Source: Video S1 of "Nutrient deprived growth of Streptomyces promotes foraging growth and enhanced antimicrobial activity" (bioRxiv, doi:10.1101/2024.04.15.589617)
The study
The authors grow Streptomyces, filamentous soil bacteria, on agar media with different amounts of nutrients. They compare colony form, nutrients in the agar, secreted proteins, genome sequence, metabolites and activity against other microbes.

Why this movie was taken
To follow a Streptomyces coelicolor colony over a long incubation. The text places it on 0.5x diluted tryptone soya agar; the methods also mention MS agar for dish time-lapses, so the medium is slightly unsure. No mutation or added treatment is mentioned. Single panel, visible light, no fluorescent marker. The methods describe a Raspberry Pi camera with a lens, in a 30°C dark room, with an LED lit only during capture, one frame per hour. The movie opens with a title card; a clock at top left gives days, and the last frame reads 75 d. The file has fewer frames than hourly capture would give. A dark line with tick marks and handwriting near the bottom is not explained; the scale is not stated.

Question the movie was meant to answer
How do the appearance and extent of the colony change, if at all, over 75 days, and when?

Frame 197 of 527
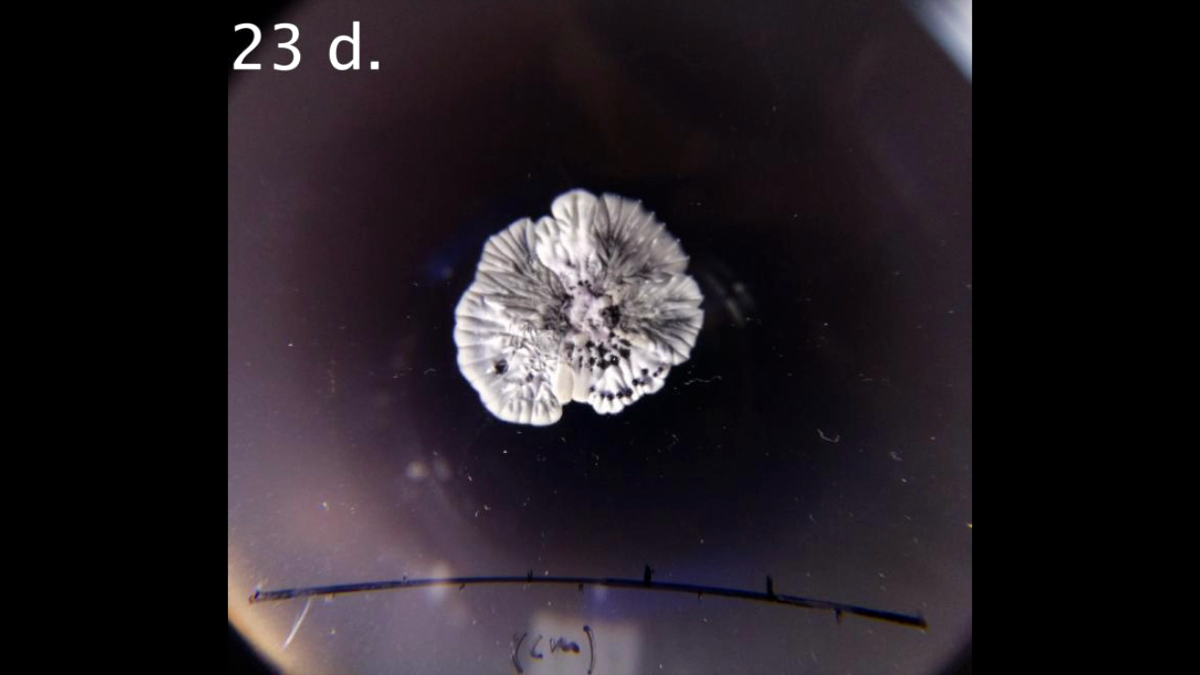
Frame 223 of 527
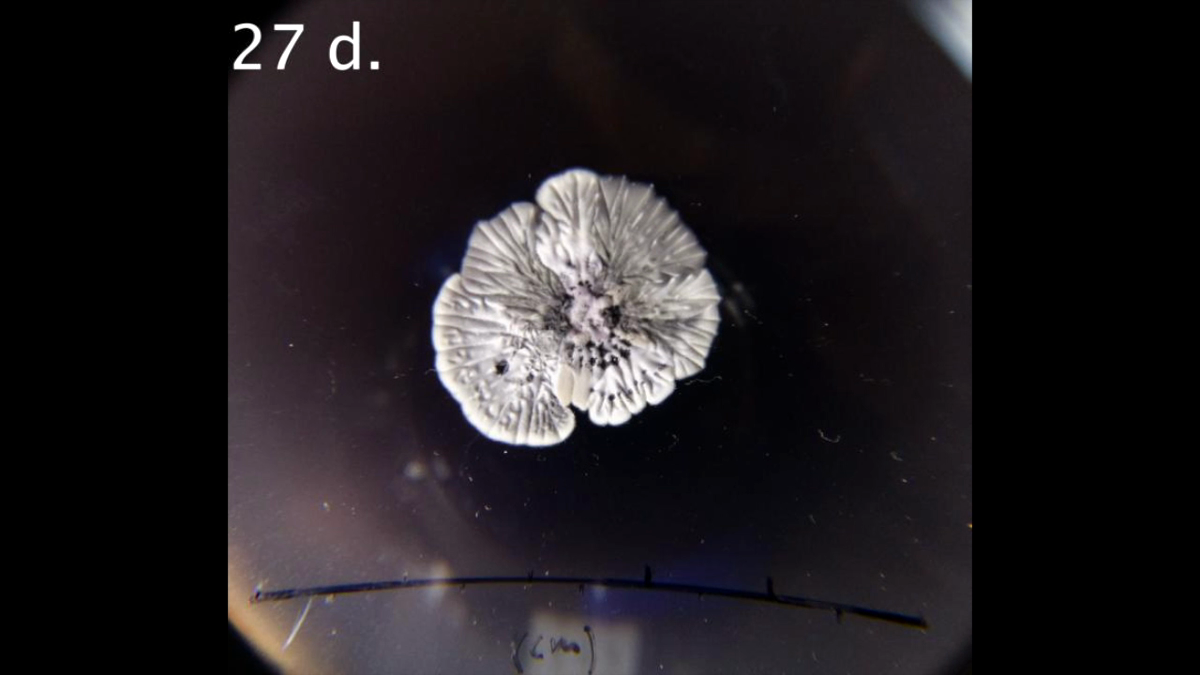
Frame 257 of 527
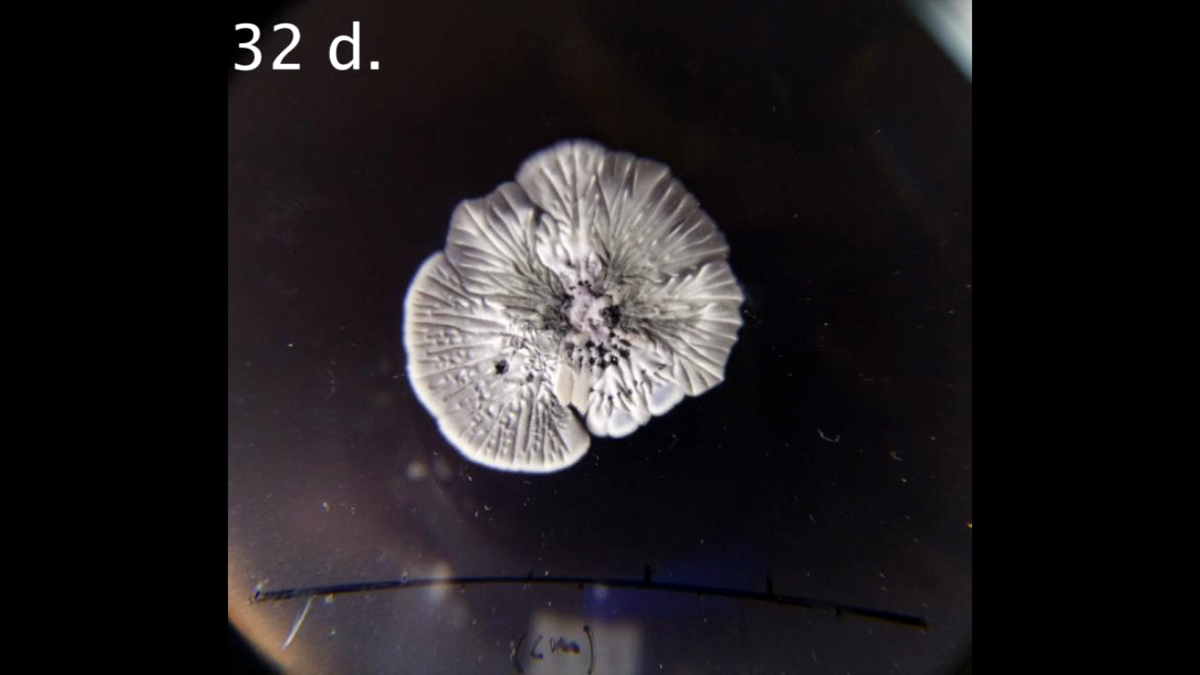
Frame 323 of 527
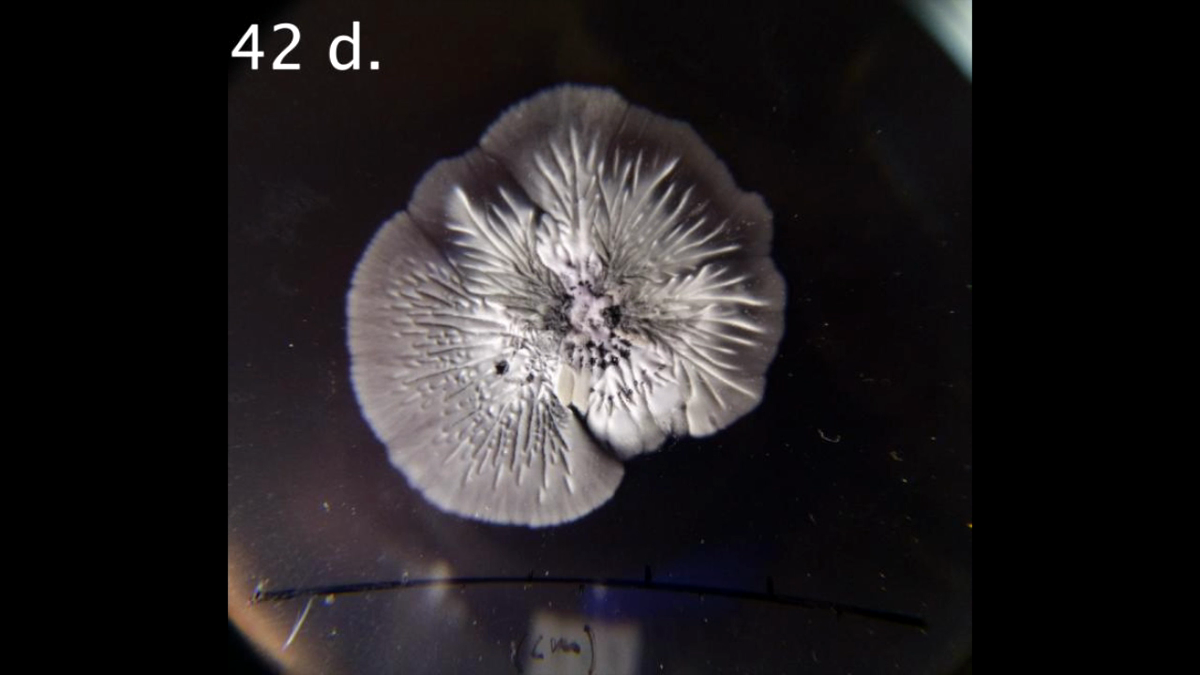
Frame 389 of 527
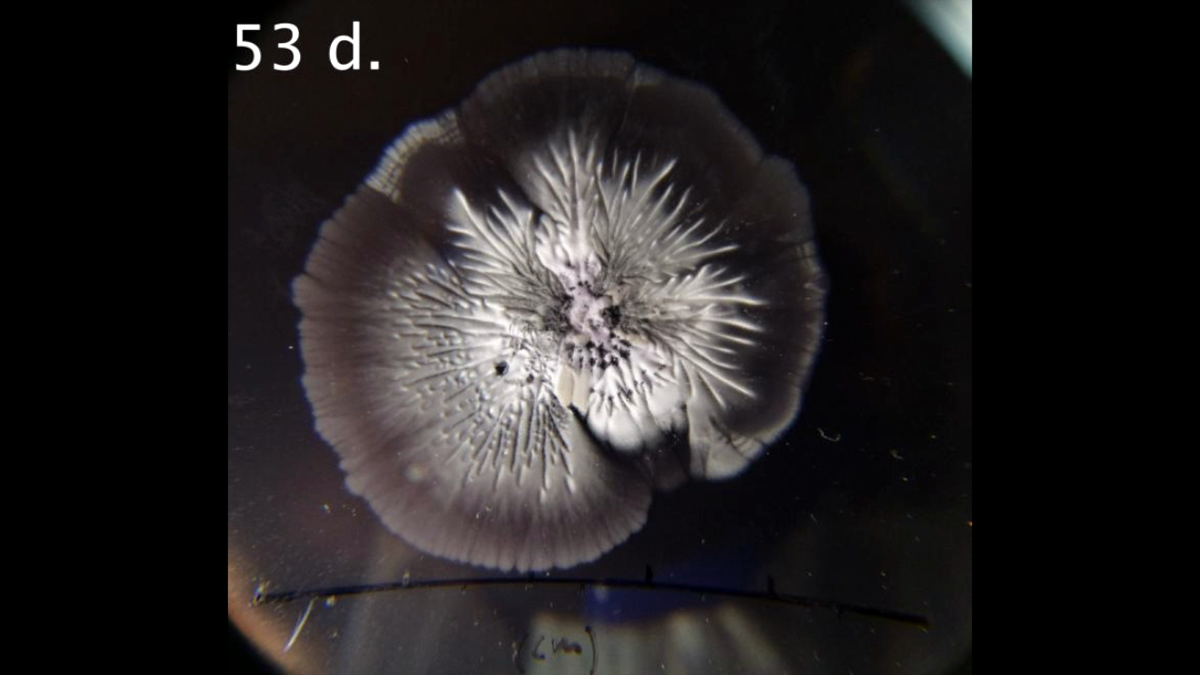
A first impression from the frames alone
The margin switches from dense, furrowed mycelium to thin, flat mycelium without changing its speed. Frames: furrows stop extending around the fast margin at about 34-39 d and a smooth, greyer band forms outside them, while the notes measure the front at a steady 0.4 mm per day or so before and during the switch. Established: in filamentous colonies, tip extension and branching or biomass yield can be regulated separately. Inference: the colony keeps its tip extension rate but reduces branching, aerial growth or both, so advance is uncoupled from biomass for weeks. This is unlike S. venezuelae exploration, which is much faster.

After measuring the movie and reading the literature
Starving colony keeps advancing while its edge fades
In one soil-bacterium colony, the newly formed edge became about half as bright between roughly days 25 and 38 while still advancing at nearly the same speed, then slowed mildly, and each late strip faded further after the edge had passed.

First, what could not be tested or came out against the reading. Biomass, branching and hyphal depth cannot be measured from this movie; the file lacks the hourly images; no other movie shows the transition; and the front does slow after day 42. This is one colony.

The first reader said that the margin of a Streptomyces coelicolor colony switches to thin, flat growth without changing speed. I timed the front's arrival at each pixel and asked how bright each strip was when new and how bright it stayed.

For the days named, the core holds. Comparing days 34-42 with 28-34, speed stayed within 10% in 25 of 28 angles, and none slowed by more than that. New margin was dimmer than at days 22-27 in 28 of 28, at a median of 53%. Later the front slowed: 15 of 28 angles by more than 10% at days 42-50, 17 of 26 at days 50-58. Aligned on each angle's own half-dimming, 27 of 28 slowed, typically by 10-18%. 'Nearly constant, then mildly slower' is the fair wording.

'Switch' is too strong. Front brightness runs smoothly from 175 levels on day 25 to 8 on day 61. Furrow relief drops more sharply, from 22.9 for day-30 material to 7.8 for day 38, but in proportion to brightness it does not clearly change. The crisp border in late stills has a second cause: material laid after about day 37 loses 75-80% of its signal later, mostly in 10-15 days, while day-16 material loses none. Stable control patches and equal fading in all colours speak against lamp drift and pigment.

The slow lower-right lobe moved at about 0.2 mm/d while thick and 0.31-0.47 once thin, in 4 of 4 angles. Part is a neighbour sweeping in. It shows that the method detects speed changes.

Video S2, thin from early on, advances on 19 of 19 rays and speeds up, so advance does not need dense growth.

The paper already names the transition foraging, links it to nutrient loss and shows by SEM, on another medium, hyphae inside the agar. Brightness measures scatter, so submerged growth could look thin without being sparse; this is the main open rival. The paper dates the change to around day 50; half-dimming here is at 29-43 days.

Advance that hardly depends on nutrients while density or height does is known in Ganoderma (PMC10687231) and E. coli (PMC12106844). S. venezuelae exploration is about five times faster. What is left as new is the timing, and the fading of strips after the edge has passed.

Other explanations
1. Growth goes below the surface rather than sparse. For: SEM on FAM (fig 3F). Against: nothing in this movie separates it. About 40% as a major contributor; it would undercut 'uncoupled from biomass'.
2. Later loss, lysis, wetting or flattening makes the thin zone. For: 60-80% of signal goes after passage. Against: the front is already dimmer on arrival in 28 of 28 angles. A real second component, cause unknown.
3. Pigment hides the growth. For: the agar darkens. Against: agar at the front is dark and stable (9-17 levels) from 13 d, while fronts arriving at 16-25 d are brightest; colours fade together. About 10%.
4. Lamp or exposure drift, or the frame-351 jump. Against: stable patches; dimming starts well before 351. About 3%.
5. Mutant sectors. The paper found no terminal deletions in sequenced FAM sectors, but did not sequence this colony. Does not explain dimming in all 28 angles; could explain why the slow lobe was slow. Below 10% for the main effect.

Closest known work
Nearest: the source preprint 10.1101/2024.04.15.589617 (opened): same colony and transition; no front kinetics.
Nearest in principle: PMC10687231 (opened): in two Ganoderma fungi radial rate varies little with malt concentration while density and biomass rise with it; compares plates, not one colony over time.
PMC12106844 (opened): E. coli colonies keep a similar radial speed at three glucose levels while height depends on glucose and slows first; hours rather than weeks, mechanical cause.
PMC5207766 (opened): S. venezuelae exploration, glucose depletion, non-branching, about 1.5 um/min, roughly five times faster.
PMC13538131 (opened in part): review citing foraging, mechanism unresolved, no kinetics in the passages read.
What is left as new: the measured timing of speed, dimming and later fading in one Streptomyces colony.

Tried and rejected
First S2 edge tracker stuck on the inner ring, returned zero speed, and an earlier attempt crashed; replaced by monotone arrival tracing. S3/S4 edge tracking gave inconsistent radii and is discarded. S2 contrast values in a check come from the failed tracker and are not used. Lamp drift, frame 351 and pigment tested and not enough. Relative furrow contrast did not confirm flattening independent of dimming. Absolute scale uncertain: the S2 ruler and fig 2D bar disagree by about 20%. Speeds after 62 d could not be fitted.

